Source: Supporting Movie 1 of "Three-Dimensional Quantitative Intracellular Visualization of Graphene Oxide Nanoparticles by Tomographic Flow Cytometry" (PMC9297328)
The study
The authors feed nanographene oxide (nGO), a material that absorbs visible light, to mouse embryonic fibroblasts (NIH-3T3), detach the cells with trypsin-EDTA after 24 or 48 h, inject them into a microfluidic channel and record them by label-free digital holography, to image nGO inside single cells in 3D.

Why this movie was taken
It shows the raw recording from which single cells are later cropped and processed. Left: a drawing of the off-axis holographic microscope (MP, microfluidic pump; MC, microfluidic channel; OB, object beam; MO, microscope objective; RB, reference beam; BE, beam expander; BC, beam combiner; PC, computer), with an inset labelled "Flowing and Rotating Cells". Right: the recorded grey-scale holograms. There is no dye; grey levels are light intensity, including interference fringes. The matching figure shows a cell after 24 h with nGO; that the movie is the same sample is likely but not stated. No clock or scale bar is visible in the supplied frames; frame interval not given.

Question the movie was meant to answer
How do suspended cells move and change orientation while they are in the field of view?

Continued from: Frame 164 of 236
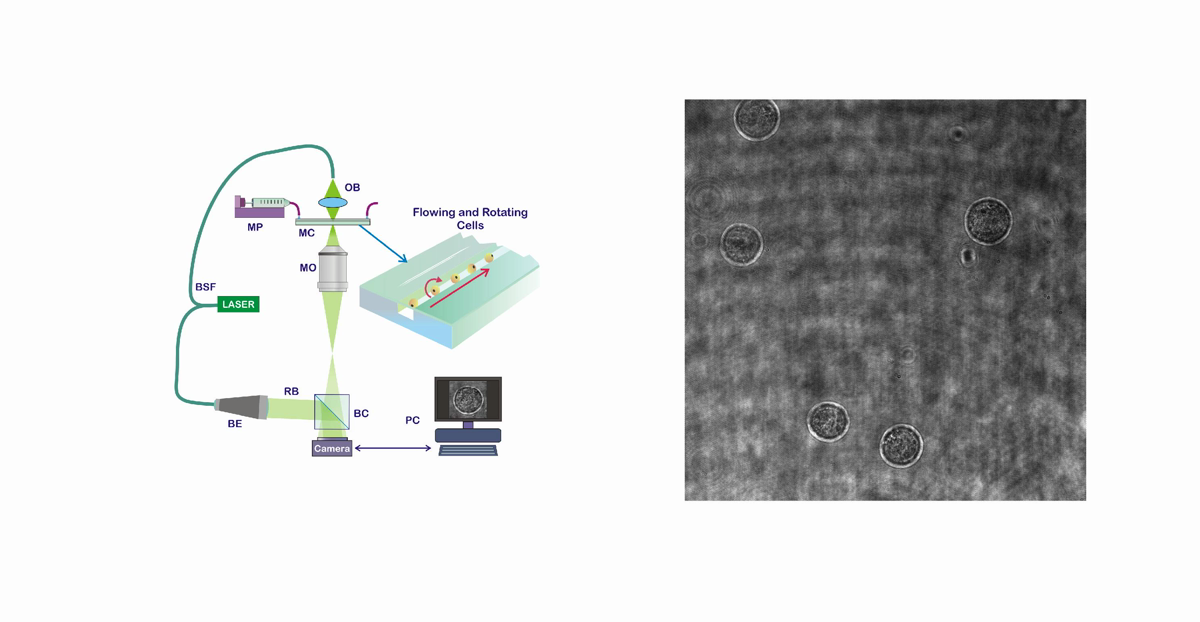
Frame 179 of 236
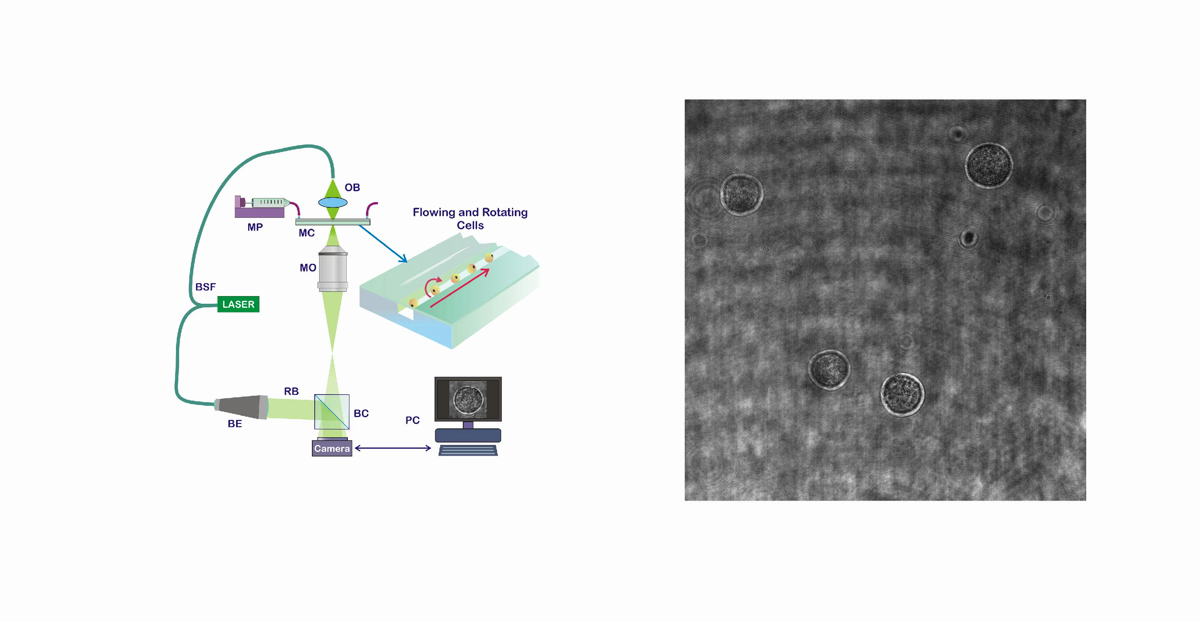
The flow clears the second fibroblast out downstream and moves the other four forward by about 1.2 to 1.3 diameters each, somewhat faster than over the previous interval. The fifth and sixth keep their spacing almost exactly, which fits two independent cells in similar flow, and no cell blebs, spreads or stalls.

With the third cell gone ahead, the slow dark body drops from nearly half that cell's speed to about a third, close to its earlier solo pace, and the gap widens steadily. This supports the idea that fluid around the passing cell had been dragging the body along. It still changes outline, as in tumbling.

The fourth cell, if anything, moves slightly slower than the larger third and matches the fifth and sixth, so my suggestion that it rides in faster fluid should be dropped.

Rolling continues. Dark patches in the fourth and fifth cells slide from the middle toward the rear margin together. The third cell's interior now matches the one it showed about 108 frames and 6.5 diameters upstream, so it too has made a full turn, again under half the rate of rolling without slip.

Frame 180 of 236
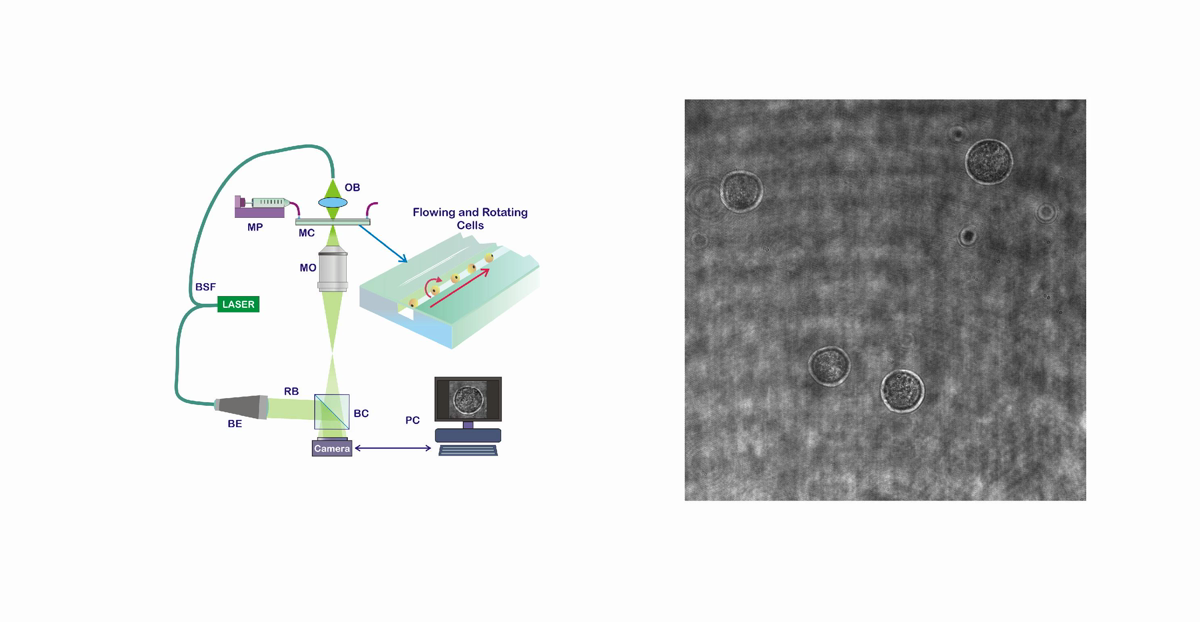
The flow carries all four fibroblasts about 0.08 of a diameter further downstream in this single frame, nearly in step and without visible sideways drift. They stay rounded, with no sign of blebbing, spreading or renewed grip. The slow dark body advances a little under half as far, so it remains in slower fluid; its outline looks more compact, but one frame cannot separate tumbling from defocus.

This short step shows which changes are not rolling. At the rate of the second and third cells, about 50° per diameter, a cell should turn only about 4° here. Its broad light and dark patches indeed largely persist, while the fine grain rearranges, including brighter speckle toward the leading side of the third cell. The whole field also brightens by about a tenth in this frame, so changed illumination and the fixed fringes account for much of it. Fine texture is therefore poor evidence of rolling; the case rests on patches that cross a cell and on interiors that recur after a full turn.

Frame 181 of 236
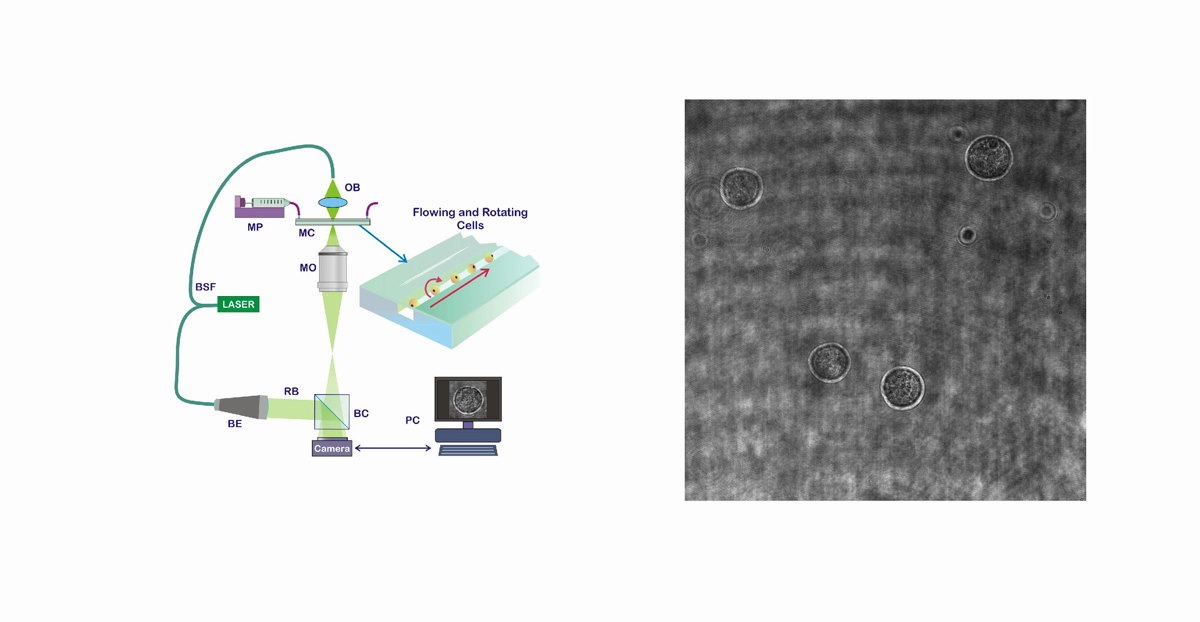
The flow carries the four fibroblasts another 0.07 to 0.09 of a diameter downstream, nearly in step and in straight lanes. Their margins stay rounded and free of blebs, so nothing suggests renewed adhesion. The slow dark body stays well behind the third cell's pace, still in slower fluid.

The third cell offers a real landmark: a small, dark, round structure stands out just inside its leading margin. A matching structure stood in the same place, amid a matching interior, at about frames 74–75, one full turn earlier, and on both occasions the dark feature came in from the leading rim over the preceding six frames or so. That makes it part of the cell rather than a chance fringe, and its return confirms the roll. It could be a vesicle, a lipid droplet or an nGO-filled endosome; darkness here can come from refraction as well as absorption, so its identity stays open. A turn of about 4° in this frame cannot by itself make it stand out so suddenly, so focus or the flickering illumination probably sharpened it.

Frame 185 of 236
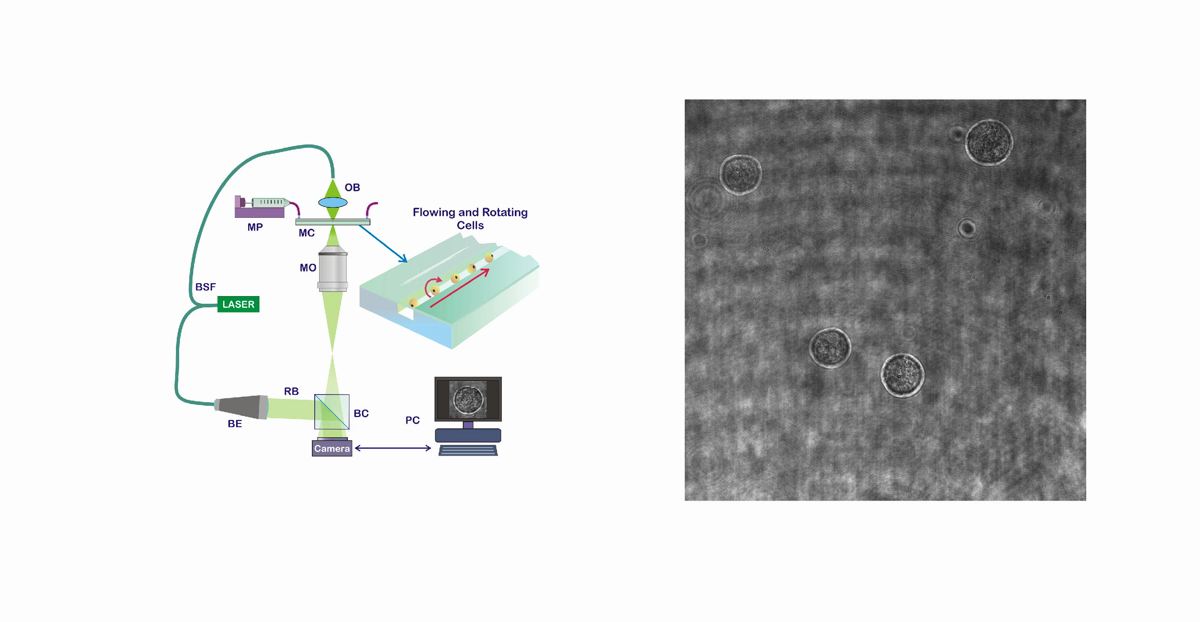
The flow carries all four fibroblasts about a third of a diameter downstream, nearly in step, while their rounded, bleb-free margins still give no sign of renewed adhesion. The slow dark body covers about a third of the third cell's distance, so it remains in slower fluid.

The third cell's landmark loses contrast within a frame or two, just as its match did one turn earlier, when it also faded after a few frames. Fading at the same stage of the turn suggests a real structure that is sharp only over a short range of depth or angle, rather than a passing body. A turn of under 20° in this interval, as the cell's earlier full turn predicts, would not carry it far.

The fifth cell's rolling is easier to follow: its dark patch, earlier in the middle, now reaches the rear margin. The smooth, rounded patches that appear in its interior coincide with a brighter field, so they cannot be taken as nuclear or vacuolar boundaries.

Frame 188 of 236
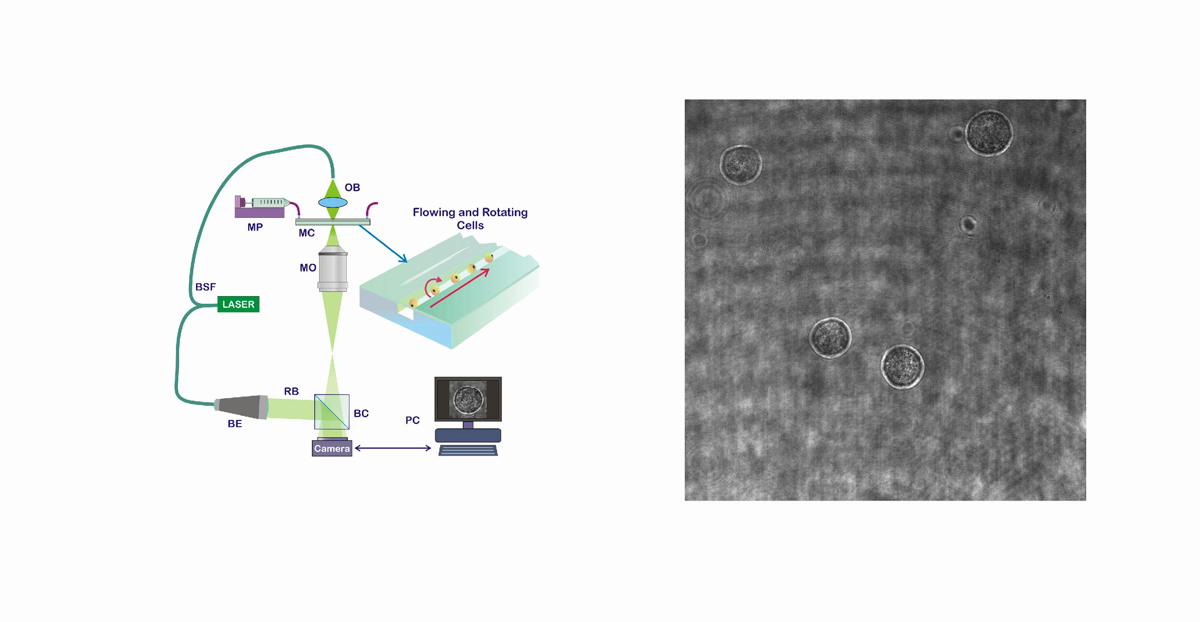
The flow carries all four fibroblasts about 0.2 of a diameter downstream at an even, matched pace, and they stay rounded and free of blebs. The third cell slides past a small ringed particle almost touching its rim in projection, yet the particle does not move, so it is probably at another height or on the optics rather than attached to the cell. The slow dark body covers about a third of the third cell's distance and goes from compact to elongated and tilted, as in tumbling.

At about 50° per diameter the cells should turn only about 10° here. The fifth cell's smooth patches give way to finer grain after one frame, too fast for such a turn; the field's brightness is flickering over these frames, which probably explains it. In the sixth cell a dark speck slips slightly rearward and is then lost. The wall-facing side of a rolling cell would lag like this, but the speck lasts too briefly to separate rolling from a fringe. The interval adds little to the case for rolling already made by the second, third, fourth and fifth cells.

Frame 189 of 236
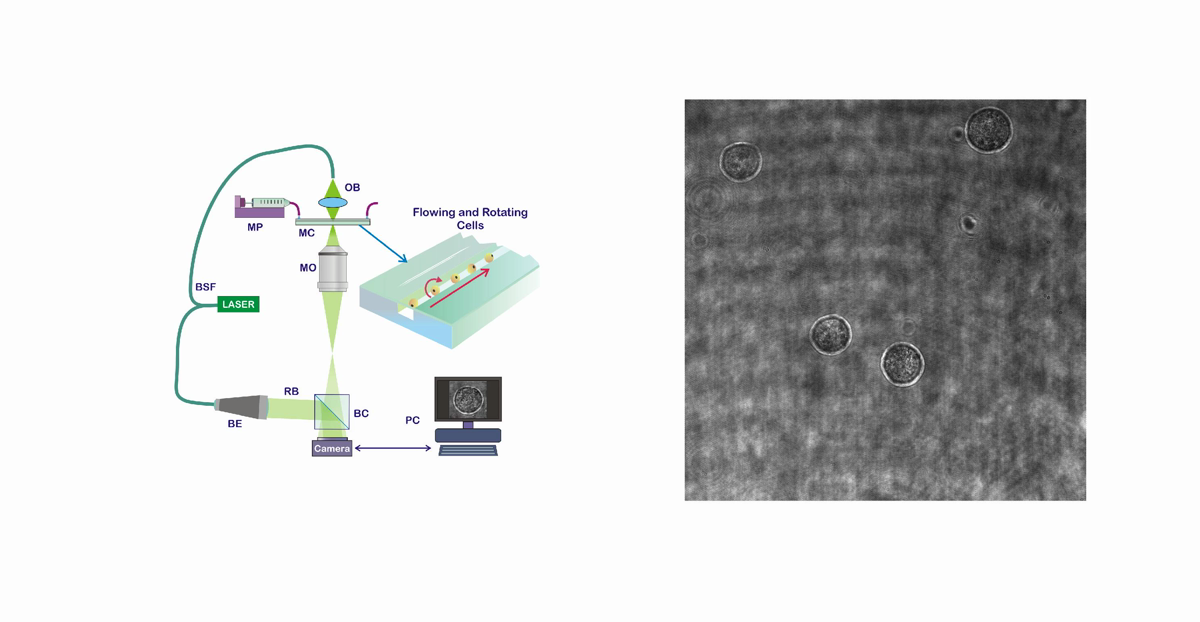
The flow moves all four fibroblasts another 0.06 to 0.07 of a diameter downstream, in step and along their lanes. Their spacing and rounded margins do not visibly change, and none blebs, spreads or stalls. The cells are still passive passengers, with no sign of regained adhesion. The small ringed particle beside the third cell stays in place as that cell slides by, further evidence that it is not attached. The slow dark body barely advances and keeps much the same tilt, so this step adds nothing to the case for tumbling.

The fourth cell has now come full circle: its interior again matches the one it carried at about frame 86, 7.9 diameters upstream, a turn of about 46° per diameter. It is the third cell to complete a revolution within the field. In this single frame a cell should turn only about 3°, and the broad patches in the fifth and sixth cells indeed hardly change; the finer rearrangement comes with a drop in field brightness and is not evidence of rolling.

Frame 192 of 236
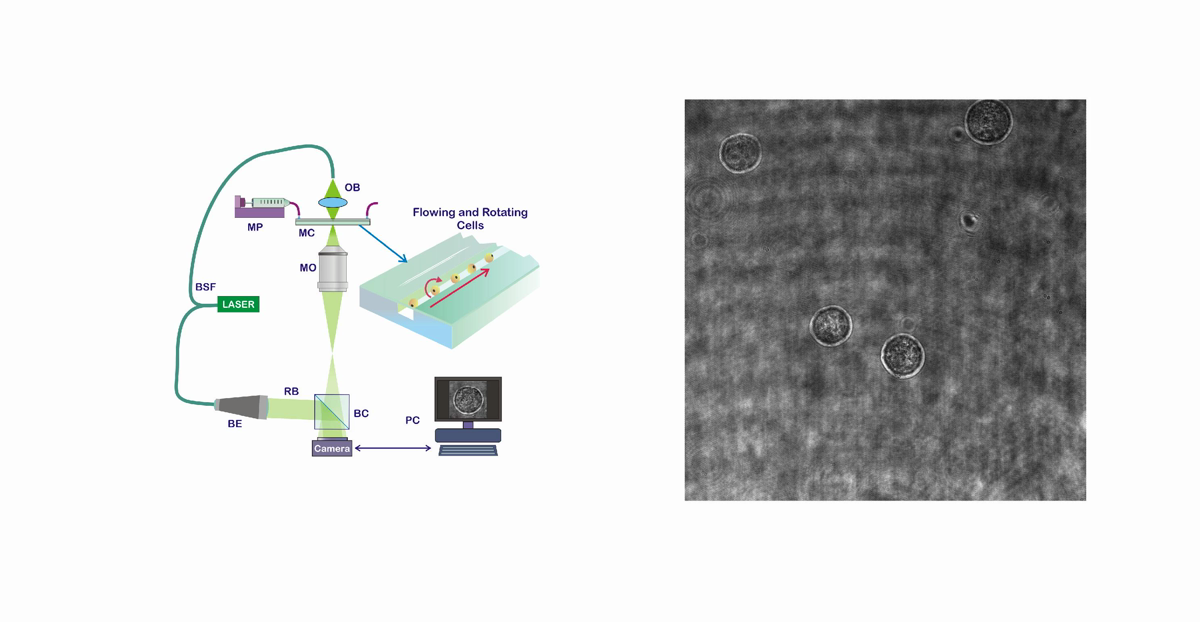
The flow carries all four fibroblasts about 0.2 of a diameter downstream, in step and in straight lanes, and brings the third to the edge of the imaged stretch, where its leading rim just begins to leave. The cells stay rounded and free of blebs, still with no sign of renewed adhesion. The slow dark body covers roughly 30% of their distance, as expected once clear of the third cell's wake.

The sixth cell closes on a faint ringed body straight ahead, the slow mid-channel one. Far from any cell this body crept at about a fifth of a cell's speed; here it moves at nearly half the sixth cell's pace. Fluid pushed ahead of the cell is probably driving it, which suggests a similar height, as with the dark body before it. Their rims now almost touch in projection, but it has not stepped aside.

The fourth cell's dark patch is back near its rear margin, where it stood about a hundred frames earlier, as a completed turn predicts. Other interior changes are too brief for a turn of about 10° and probably reflect fringes and flickering light.

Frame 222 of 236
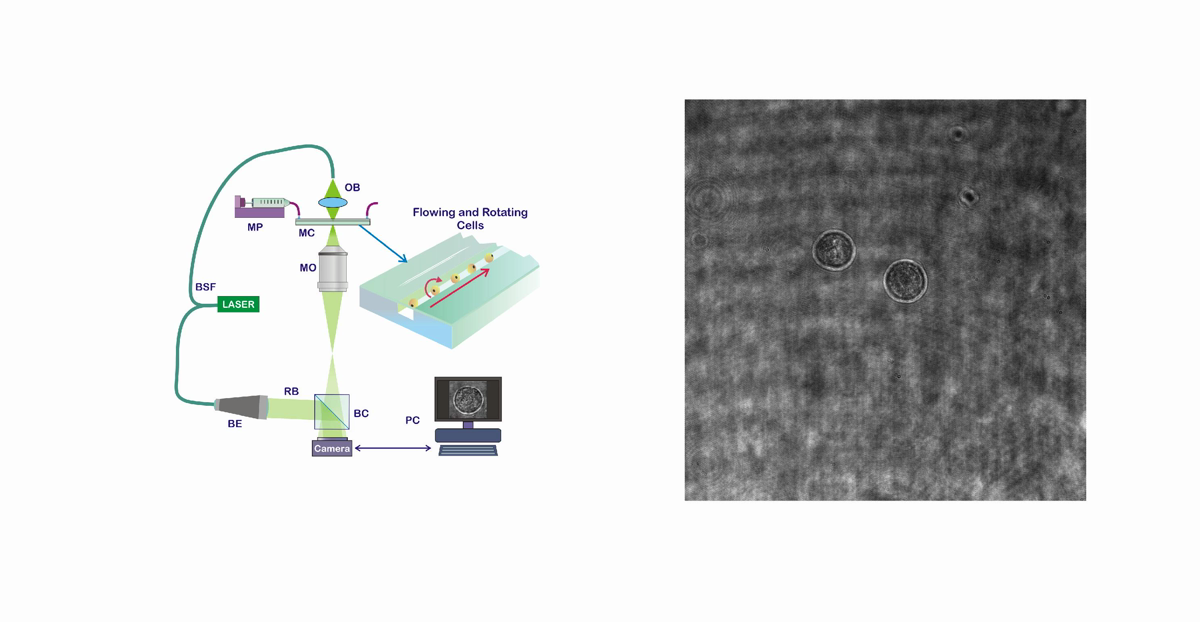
The flow carries the third fibroblast and then the fourth out downstream, while the fifth and sixth advance about 1.8 to 1.9 diameters with almost unchanged spacing. The fifth and sixth both move more slowly in the second half of this interval, as does the dark body, so pump output probably dipped. Regained adhesion would more likely slow cells individually. No cell blebs or spreads, and the dark body still covers about a third of their distance.

The ringed particle beside the departed third cell has not moved, confirming that it was not attached. The faint body ahead of the sixth is driven along at over half the cell's speed and edges slightly aside, then is slowly covered by the leading rim; its last traces lie along that rim toward one flank. Being pushed suggests a similar height, so it may have slipped over or under the cell, or been captured.

Rolling shows in both cells. A dark patch in the fifth moves forward from its rear half to its middle and beyond, while a dark spot in the sixth slides rearward from its middle toward the rear margin. Opposite motions in two cells moving in step cannot come from fixed fringes. At about 50° per diameter each turns about a quarter turn.

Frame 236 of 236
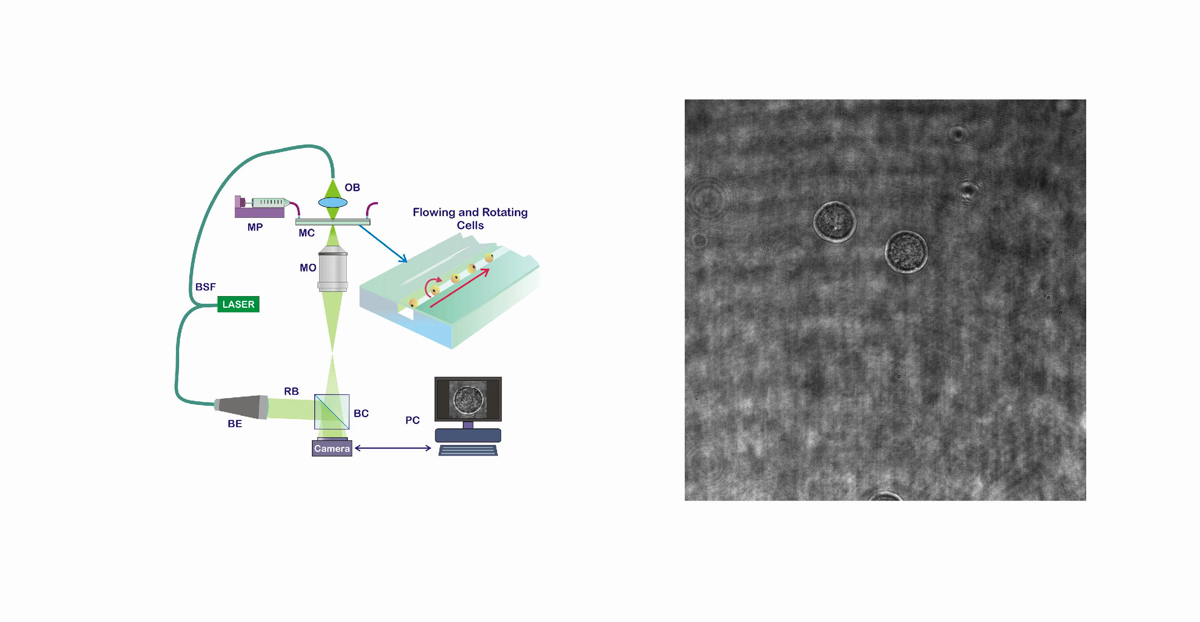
The flow carries the fifth and sixth fibroblasts about 0.7 of a diameter further downstream, still in step, while a seventh cell's rim enters from upstream at the end. Their pace stays slower than earlier, as a lasting drop in pump output would predict. Both stay rounded and bleb-free, with no sign of spreading. The slow dark body advances only about a quarter as far, and its tilted outline flattens across the flow, again as in tumbling.

The faint body has not emerged behind the sixth cell, but at its own slow pace it would only now be reaching the cell's rear rim, and longer if the cell still drags it. Its absence therefore does not yet favour capture over overlap.

The fifth cell's dark patch moves further into its leading half while the sixth's dark spot settles near the rear margin, as about a third of a right angle to half of one of further rolling would give. Overall, the movie shows passive, nearly straight transport with rolling: the second, third and fourth cells each made a full turn in view, at under half the rate of rolling without slip, as expected for cells turned by shear near a wall. nGO cannot be identified in these raw holograms.

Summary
Trypsin-EDTA frees these fibroblasts from their integrin and cadherin attachments, and cortical actomyosin tension probably holds them round. With nothing to grip, they travel as passive passengers in pumped fluid and roll as they go. One cell leaves at about frame 13, a second enters by 33, a third by 64, a fourth by 94, a fifth and sixth by 145, and a seventh at 236. All that come fully into view follow nearly straight lanes without visible blebbing, spreading or stalling. Their pace varies: the second cell slows from about 0.08 to 0.055 diameter per frame near frame 55–60, while the dark body does not, so that cell probably settled into slower fluid; cells run at about 0.08 at 164–188 and slow together to about 0.05 by 236, which points to flow, though uneven frame timing cannot be excluded. A slow dark body lagged throughout, and a faster particle overtook a cell before 94, which fits shear near a wall. Neither nucleus nor nGO could be identified.

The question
Answered. The flow carries the cells along nearly straight lanes with little sideways drift, and they turn about an axis across the flow. Dark patches move forward across the cell (second, about 72–105; fourth, 87–132; fifth, 202–232), which fixed fringes cannot do, or drift rearward more slowly than fringes would (fourth, 147–186; fifth, 155–185; sixth, 193–226). The second, third and fourth cells regain the same interior pattern after 6.9, 6.5 and 7.9 diameters, a full turn each at 46–55° per diameter. The fourth's angular corner passes from leading edge to rear over half a turn. Companion recordings of nGO-treated cells carry rotation angles that give 43–49° per diameter. This is under half of rolling without slip, as expected for a cell turned by shear near a wall rather than gripping it. In a similar set-up, NIH-3T3 cells also roll and a full turn fits in the field (PMC9406712). Single-frame texture changes, such as those at 179–189, come largely from fringes and flickering illumination. One companion cell treated for 24 h shares this movie's fixed background, so the sample is probably the same.

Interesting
First, the dark body gave way around the third cell (119–164) and then separated. Displaced fluid or brief contact could explain this; I am fairly sure they interacted and that no firm binding followed. Numerical refocusing would give both heights, and an absorption spectrum could test whether the body is an nGO clump.

Second, the fourth cell's dark patch stays dark while crossing both faces, as an absorber should; a companion cell's nGO cluster looks much the same in its raw hologram. It could be nGO, but a dense organelle is not excluded and my confidence is low. Amplitude maps through a full turn would test it. The fourth, fifth and sixth cells are also about a tenth narrower than the second and third, perhaps from cell-cycle stage; DNA staining alongside nGO content would test that.

Third, a faint body sped up from about a fifth to over half of the cell's speed as the sixth cell reached it (about 180–210), then was covered by the leading rim. The cell probably pushed it through the fluid; capture is possible but the movie ends too soon to tell. Refocusing through depth, or flowing labelled beads with fixed and live cells, would separate these.

